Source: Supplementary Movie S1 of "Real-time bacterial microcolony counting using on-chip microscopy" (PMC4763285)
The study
The authors place Staphylococcus epidermidis (ATCC 12228) directly on a bare CMOS image sensor (2.2 µm pixels), cover it with a thin nutrient agarose sheet, and image it without lenses inside a 37 °C incubator, to test automated counting and sizing of bacterial microcolonies.

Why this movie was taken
It gives close-up views of single sites within the sensor's wide field. There is no stain or fluorescent marker: the grey images are bright-field shadow images. In this method, low-resolution shadows taken at different illumination angles are combined by computer into a high-resolution image (about 0.66 µm resolution). Two panels are shown side by side, labelled "Singlet" (left) and "Doublet" (right); the text does not define these labels, which probably refer to the starting cells. Images were taken every 20 min; the printed clock runs from 00 h 00 m to 12 h 00 m. Many movie frames are repeats, and the end appears dimmed, probably a video fade. Scale bar 10 µm.

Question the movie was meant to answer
What happens at each of the two sites over the incubation, and how do the two panels compare?

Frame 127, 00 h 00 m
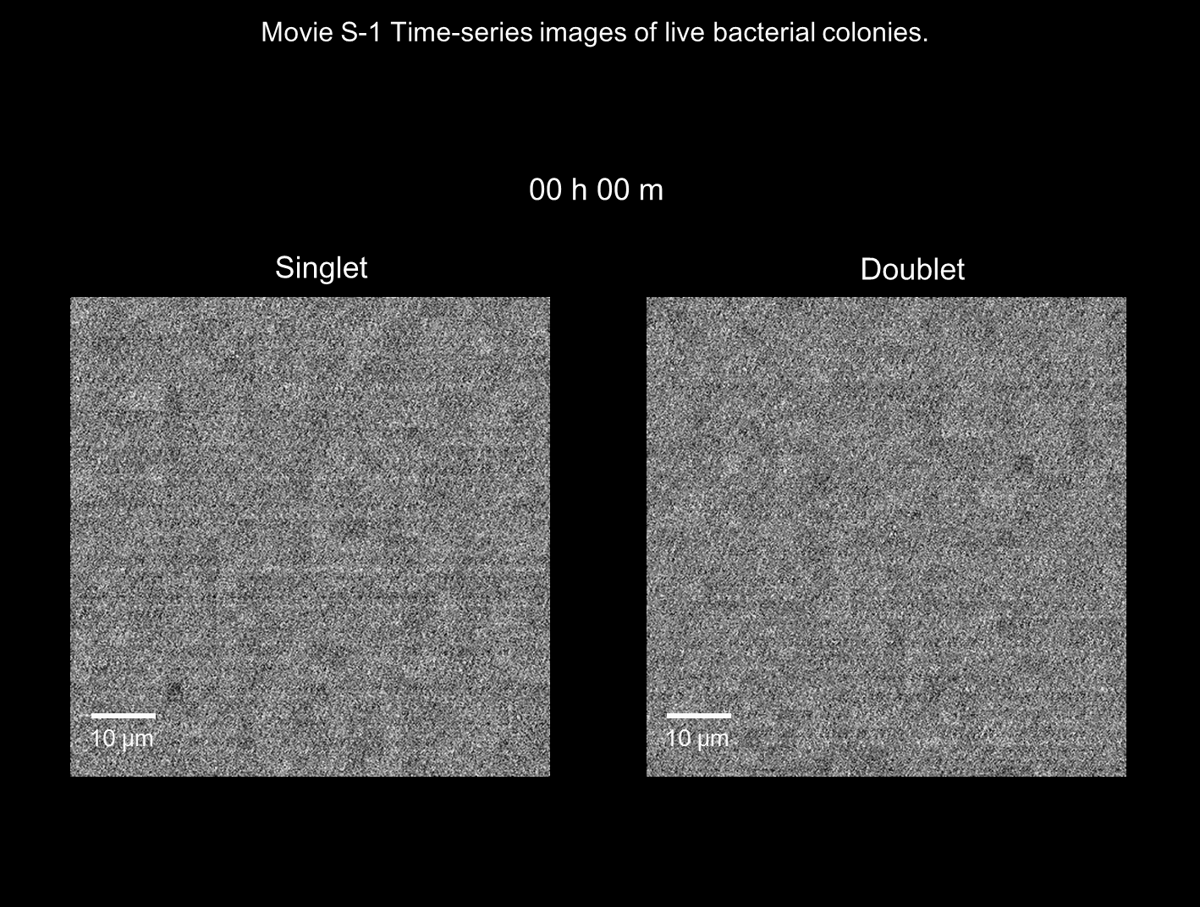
Staphylococcus epidermidis is a non-motile, Gram-positive coccus, roughly a micrometre or less across, that normally lives on human skin. Each cell grows by taking up nutrients and building new peptidoglycan, then splits across a septum. Staphylococci use division planes at right angles to one another in succession, and the daughters often stay attached, so one founder produces a compact cluster instead of a chain. Here the cells are trapped between the sensor surface and an agarose sheet that supplies water and nutrients by diffusion at 37 °C. Because they cannot swim away, each founder's descendants should pile up where it landed, and their combined scattering and refraction should cast a growing shadow. The experiment asks when that local biomass becomes detectable, and whether a site that probably began with one cell develops differently from one that probably began with an attached pair.

At 00 h 00 m, neither site has a recognisable colony. Any founders are probably still adapting to the warm, fresh medium, but this frame cannot show lag or viability: a single coccus is close to the 0.66 µm resolution and would be easily lost in the sensor noise. The few faint dark specks cannot be identified as bacteria, so the singlet and doublet states are not yet distinguishable.

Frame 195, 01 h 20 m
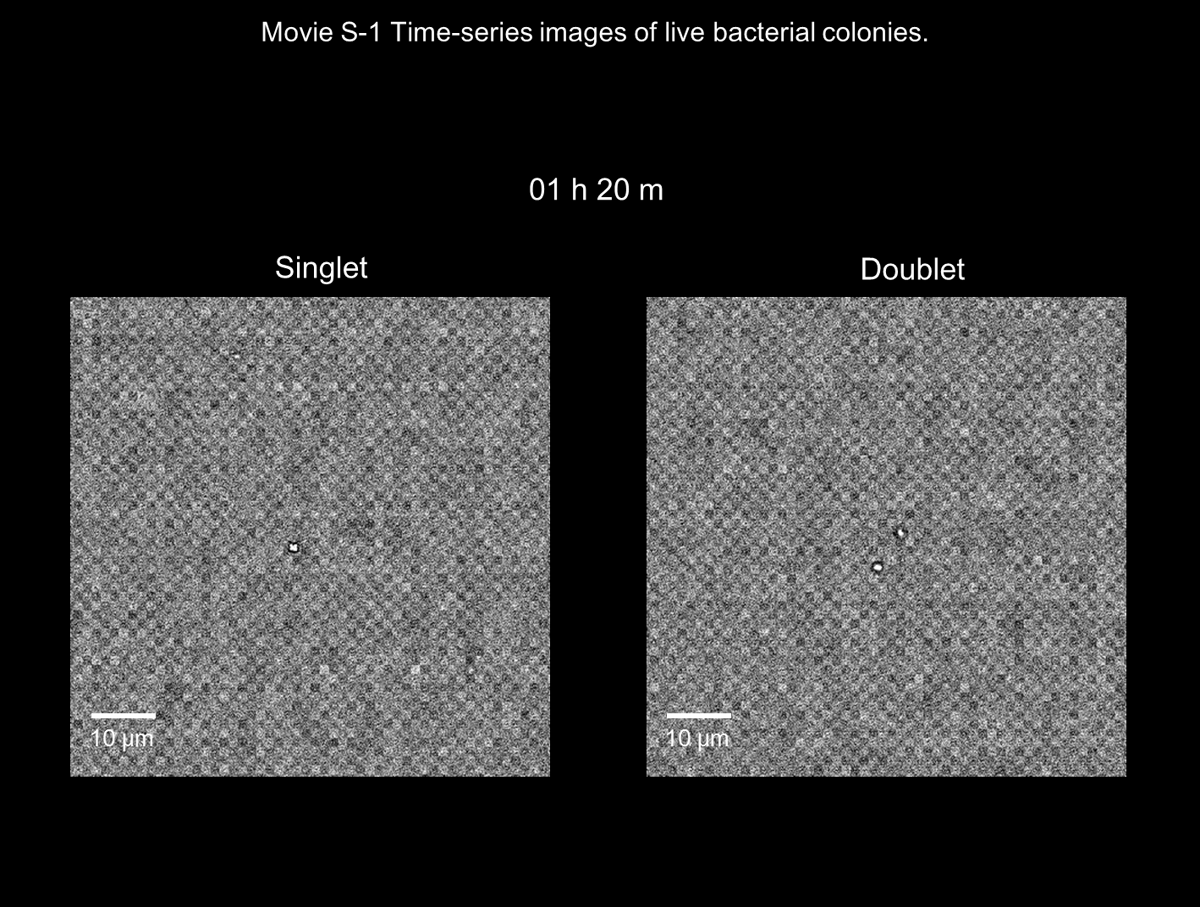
The founders have now become detectable and stay where they landed, as expected for non-motile cocci held under agarose. The doublet site shows two bodies by 00 h 20 m, and the singlet's founder appears at 00 h 40 m. Each has a bright core and dark rim, probably because a dense, rounded cell or tiny cluster refracts light like a microlens. The doublet's bodies lie about 6 µm apart, so my earlier suggestion of an attached pair looks wrong: these are probably two neighbouring founders.

The singlet's abrupt appearance is too fast to be growth from nothing; a cell settling against the sensor or crossing the detection threshold is more likely. Its signal then strengthens and broadens slightly to roughly 2 µm by 01 h 20 m, and the doublet's stronger body also intensifies. This fits early growth, perhaps a first division, but no septum or daughter cells are resolved. The doublet's other body remains weaker, which could reflect later growth or poorer optical contact. A third kind of body, a faint speck about 31 µm from the singlet's founder, is visible from 00 h 20 m and does not change, so it may be a cell that is not growing, or debris.

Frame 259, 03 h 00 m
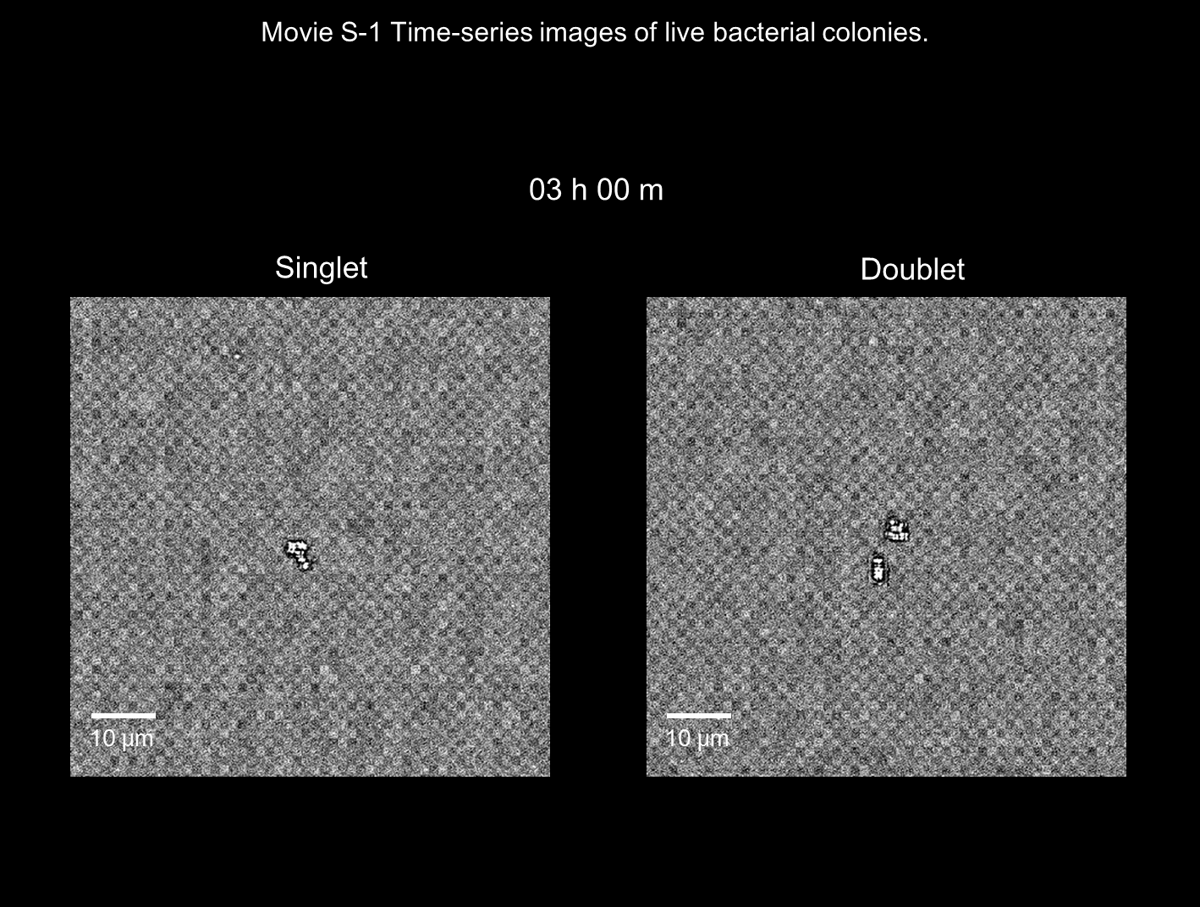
All three founders are now dividing, and their daughters stay together as microcolonies. At the doublet site, the initially weaker body becomes two-lobed by 01 h 40 m and its neighbour by about 02 h 00 m; the singlet becomes clearly multi-lobed by 02 h 20 m. The earlier suggestion that the weaker body might be growing later now looks wrong: its faintness more likely reflected small size or poor optical contact.

By 03 h 00 m each cluster spans roughly 4–5 µm in its longest direction, too large for one coccus. The lobes probably mark cells or small groups, but diffraction prevents counting. The shapes differ: one doublet cluster is compact, its partner is a short block, and the singlet has an angular extension. Changing division planes, adhesion between daughters and pressure from the agarose could together produce this variety. The doublet clusters are still separate, but growth has narrowed their gap to about 2 µm.

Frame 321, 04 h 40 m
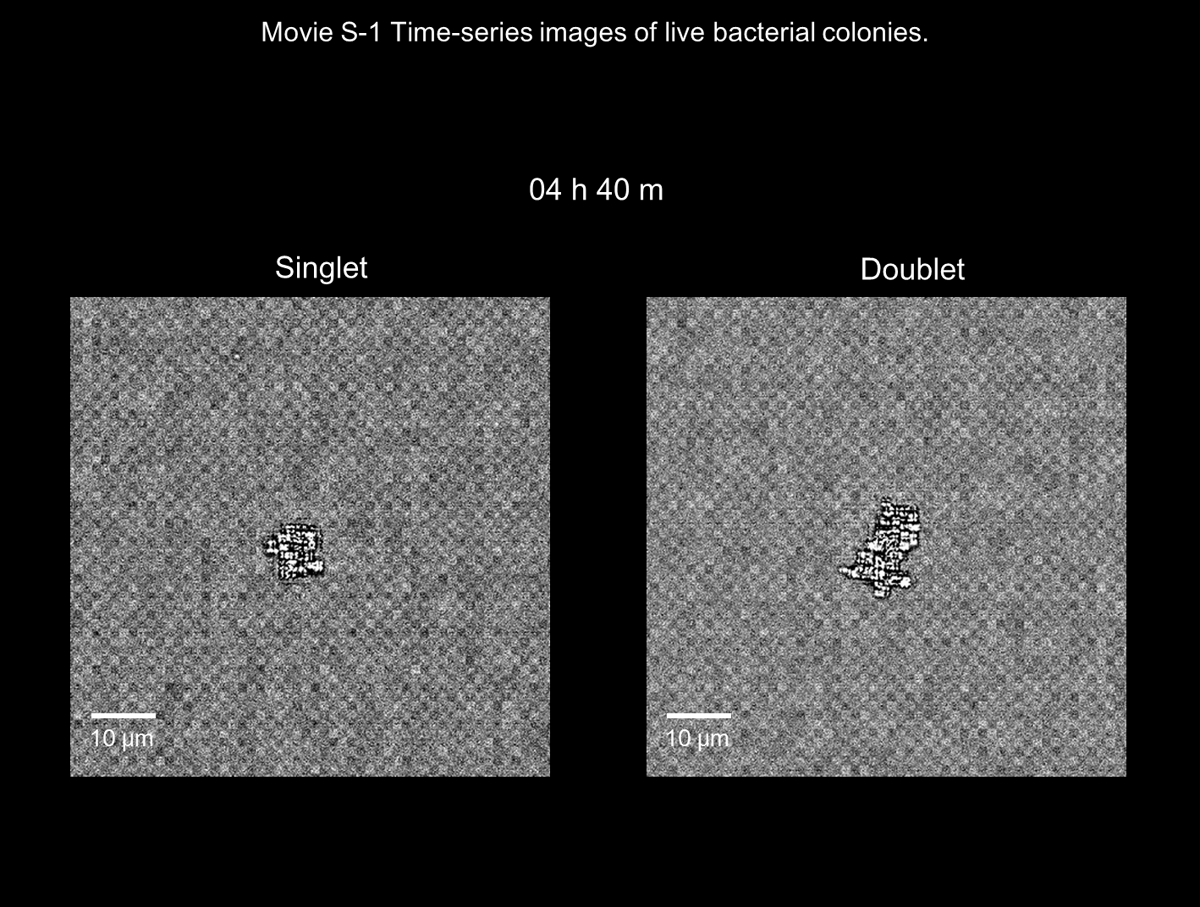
Growth has joined the two doublet microcolonies into one mass. Their facing edges close in through 03 h 40 m and meet by 04 h 00 m, where non-motile daughters were probably pushed into the gap as neighbouring cells grew and divided. The merged colony keeps its two-founder history as an elongated, stepped outline about 15 µm long, while the singlet fills in its earlier angular shape and becomes a more compact patch about 9 µm across. Short projections at both sites suggest uneven outward growth.

Each site's footprint expands roughly four- to fivefold in 100 min, consistent with a doubling time of about 40–50 min if cells stay in one layer; any stacking would mean faster growth. The doublet's larger area therefore probably reflects its two founders, not faster division. My earlier reading of lobes as cells now looks too confident: the internal grid follows the sensor axes at both sites, so it may partly be a reconstruction effect and is not evidence for right-angled division.

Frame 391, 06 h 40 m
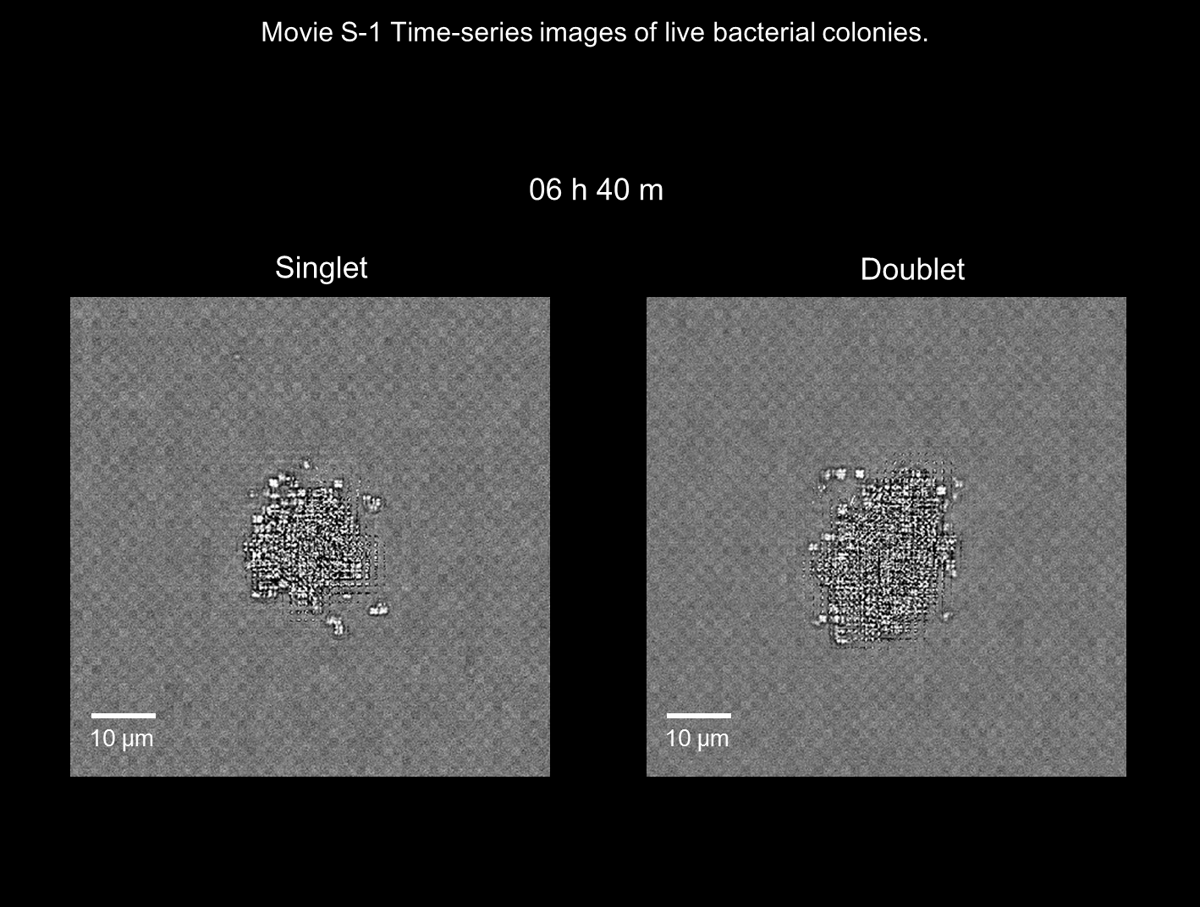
Both colonies keep expanding, but some daughters now escape the main mass. Between 05 h 00 m and 05 h 20 m, small bodies appear several micrometres beyond the edge at both sites, and more join them through 06 h 20 m. They surround the colonies while the wider field gains nothing, holding only the faint singlet-site speck that has not grown since 00 h 20 m, so they are probably shed daughters, not new founders. Because these cocci cannot swim, fluid under the agarose or a slight shift of the sheet probably carried them; the shared timing of the first ones hints at a common disturbance. My early expectation that all descendants would stay piled together was too strong.

The satellites then mostly hold position, and several become multi-lobed by 06 h 40 m, consistent with division, while the advancing colony edge reaches others. The doublet fills its notches into an oval about 21 by 27 µm; the singlet reaches about 20 µm. Both footprints grow roughly fourfold in two hours, so area doubling has slowed to about an hour. Stacking could explain this without slower division, but this view cannot show thickness.

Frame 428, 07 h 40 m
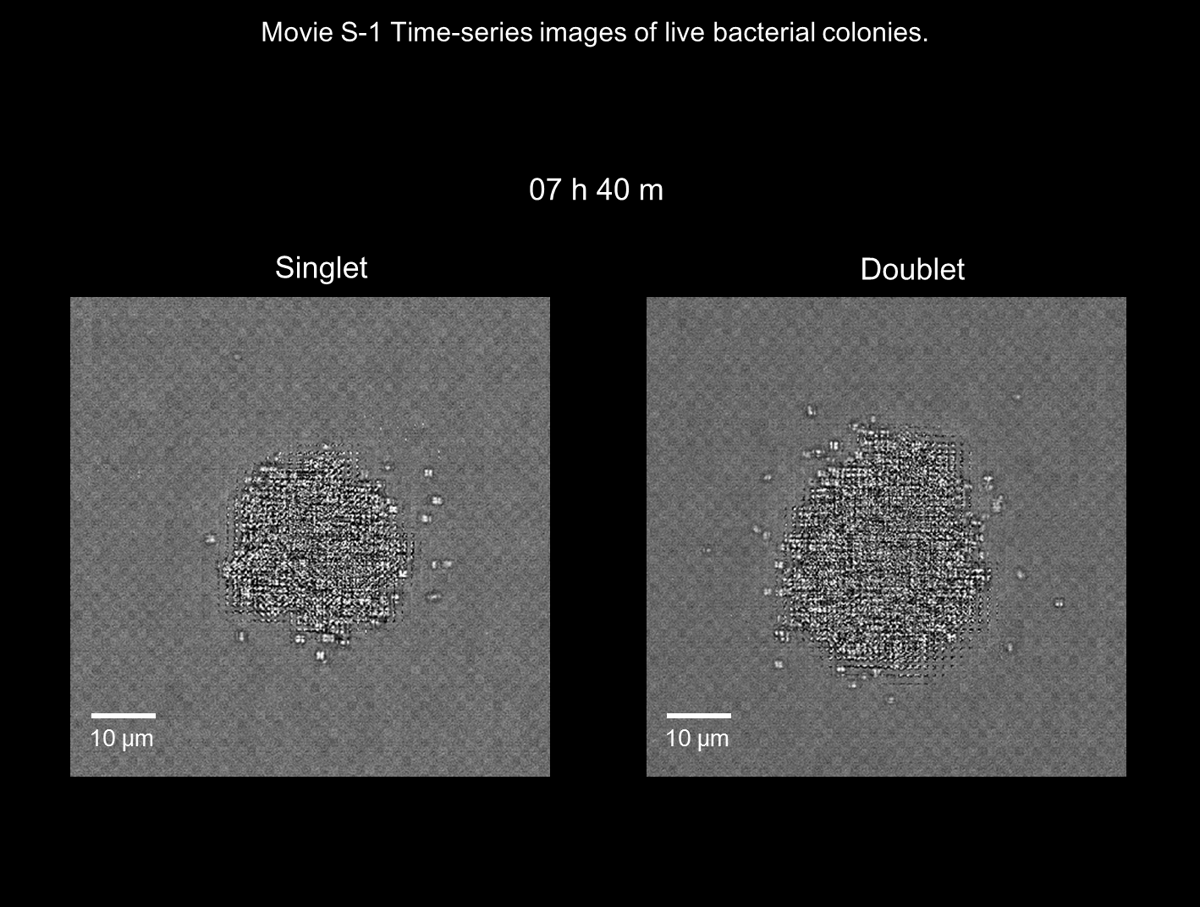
Both colonies are still in rapid growth, with the cells inside apparently contributing as well as those at the rim. Each footprint slightly more than doubles in an hour: the singlet goes from about 20 to 30 µm across, and the doublet from about 21 by 27 to 33 by 39 µm. Their edges advance about 4.5–6 µm per hour, faster than the roughly 2.5–3 µm per hour average over the preceding two hours, while the area doubling time stays close to an hour. A thin growing rim alone would tend toward constant speed, so dividing interior cells are probably pushing their neighbours outward. Flattening of a stacked colony under the agarose could also help.

The colonies overtake several earlier satellites, while new ones appear up to about 14 µm beyond the doublet's edge, too far for contiguous pushing. Many then hold position, so fluid probably carries loose daughters briefly before they stick. Because new satellites appear progressively from 07 h 00 m, repeated shedding now seems likelier than the single shared disturbance I suggested. The doublet remains larger but expands at nearly the same relative rate.

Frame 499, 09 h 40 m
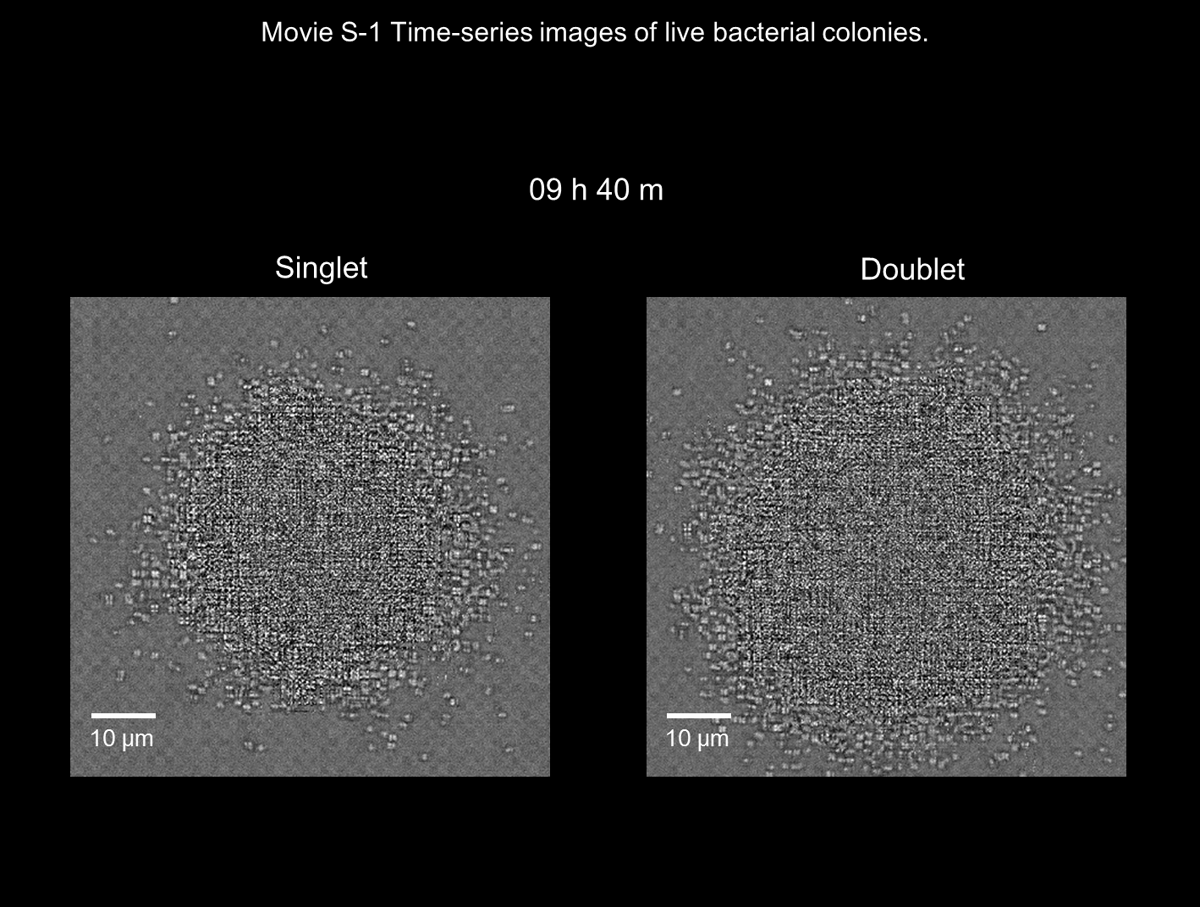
Both colonies are changing from sharply bounded masses into dense cores wrapped in loose fringes of daughters. The change starts abruptly: between 08 h 00 m and 08 h 20 m, the cells lying more than 4 µm outside the core roughly triple at both sites (about 5 to 17 at the singlet, 13 to 34 at the doublet), and some singlet daughters land 16–18 µm out, too far for contiguous pushing. Colonies across the study's wide-field movie gain outlying cells at the same clock time, so a shared trigger, perhaps fluid or a slight shift of the sheet, probably moved daughters that were already loose.

The fringe then thickens to roughly 5–10 µm. The singlet core grows from about 30 to roughly 43 by 52 µm, and the doublet's to about 52 by 55 µm. Core edges still advance at 4–5 µm per hour, while the outer boundary moves at about 6–7.5 µm per hour, faster than before. Area doubling stays near an hour until 08 h 40 m, then slackens to about 1.5- to 1.6-fold in the last hour.

The fringes surround both colonies, which fits radial outflow better than one-way drift. Growing cores may lift the agarose and open a thin fluid gap; in S. aureus, colonies draw water from agarose and float on it without swimming (PMC4850448). Weak cohesion would help: ATCC 12228 lacks the *ica* genes that make intercellular adhesive polysaccharide (PMC12364849). The doublet is now nearly round, so its shape has largely lost its two-founder history, though it stays larger.

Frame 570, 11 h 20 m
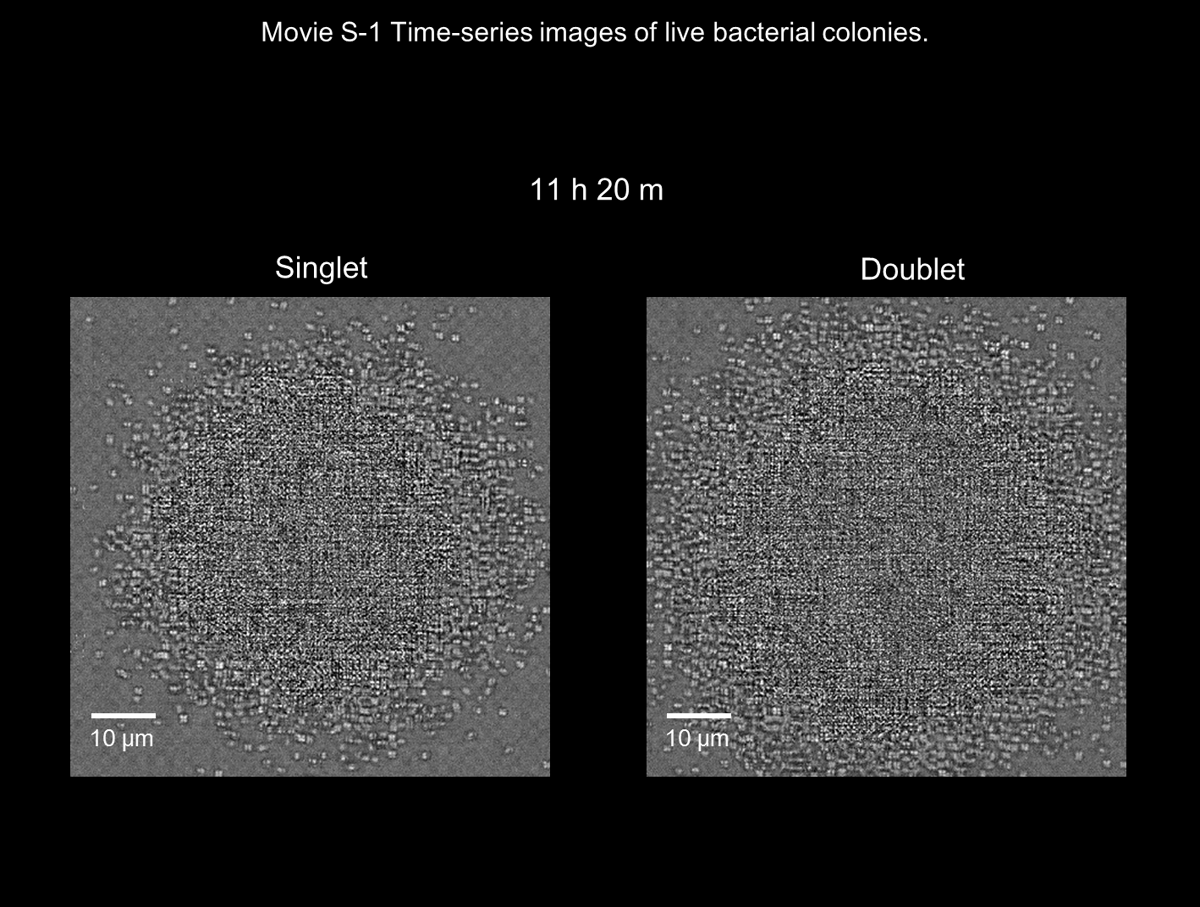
Both colonies now spread mainly through their fringes, while their dense cores widen only slowly. The singlet core reaches about 47 by 54 µm and the doublet's about 60 µm across, so core edges advance roughly 2.5–4 µm in 100 min, less than half their earlier speed. The fringes gradually crowd and broaden to about 10 µm or more. The singlet's overall span grows from about 58 to 68 µm, increasing its area only about 1.4-fold.

The core boundary may mark where stacked cells thin to a single layer, in which case continued division could feed the fringe or thicken the core unseen. Fringe cells probably divide in place too, though single divisions cannot be followed. Nutrient or oxygen shortage, known to slow growth inside dense colonies, could also contribute. In the study's wide-field movie, small and large colonies slow over the same hours, which fits a shortage shared across the sheet better than a limit set by each colony's own size. Nothing here shows dormancy or death.

The doublet's fringe runs out of view on several sides from about 10 h 00 m, and a few singlet daughters reach the edge of view by about 10 h 20 m, so the two sites' total growth can no longer be compared fairly. The doublet's core remains larger.

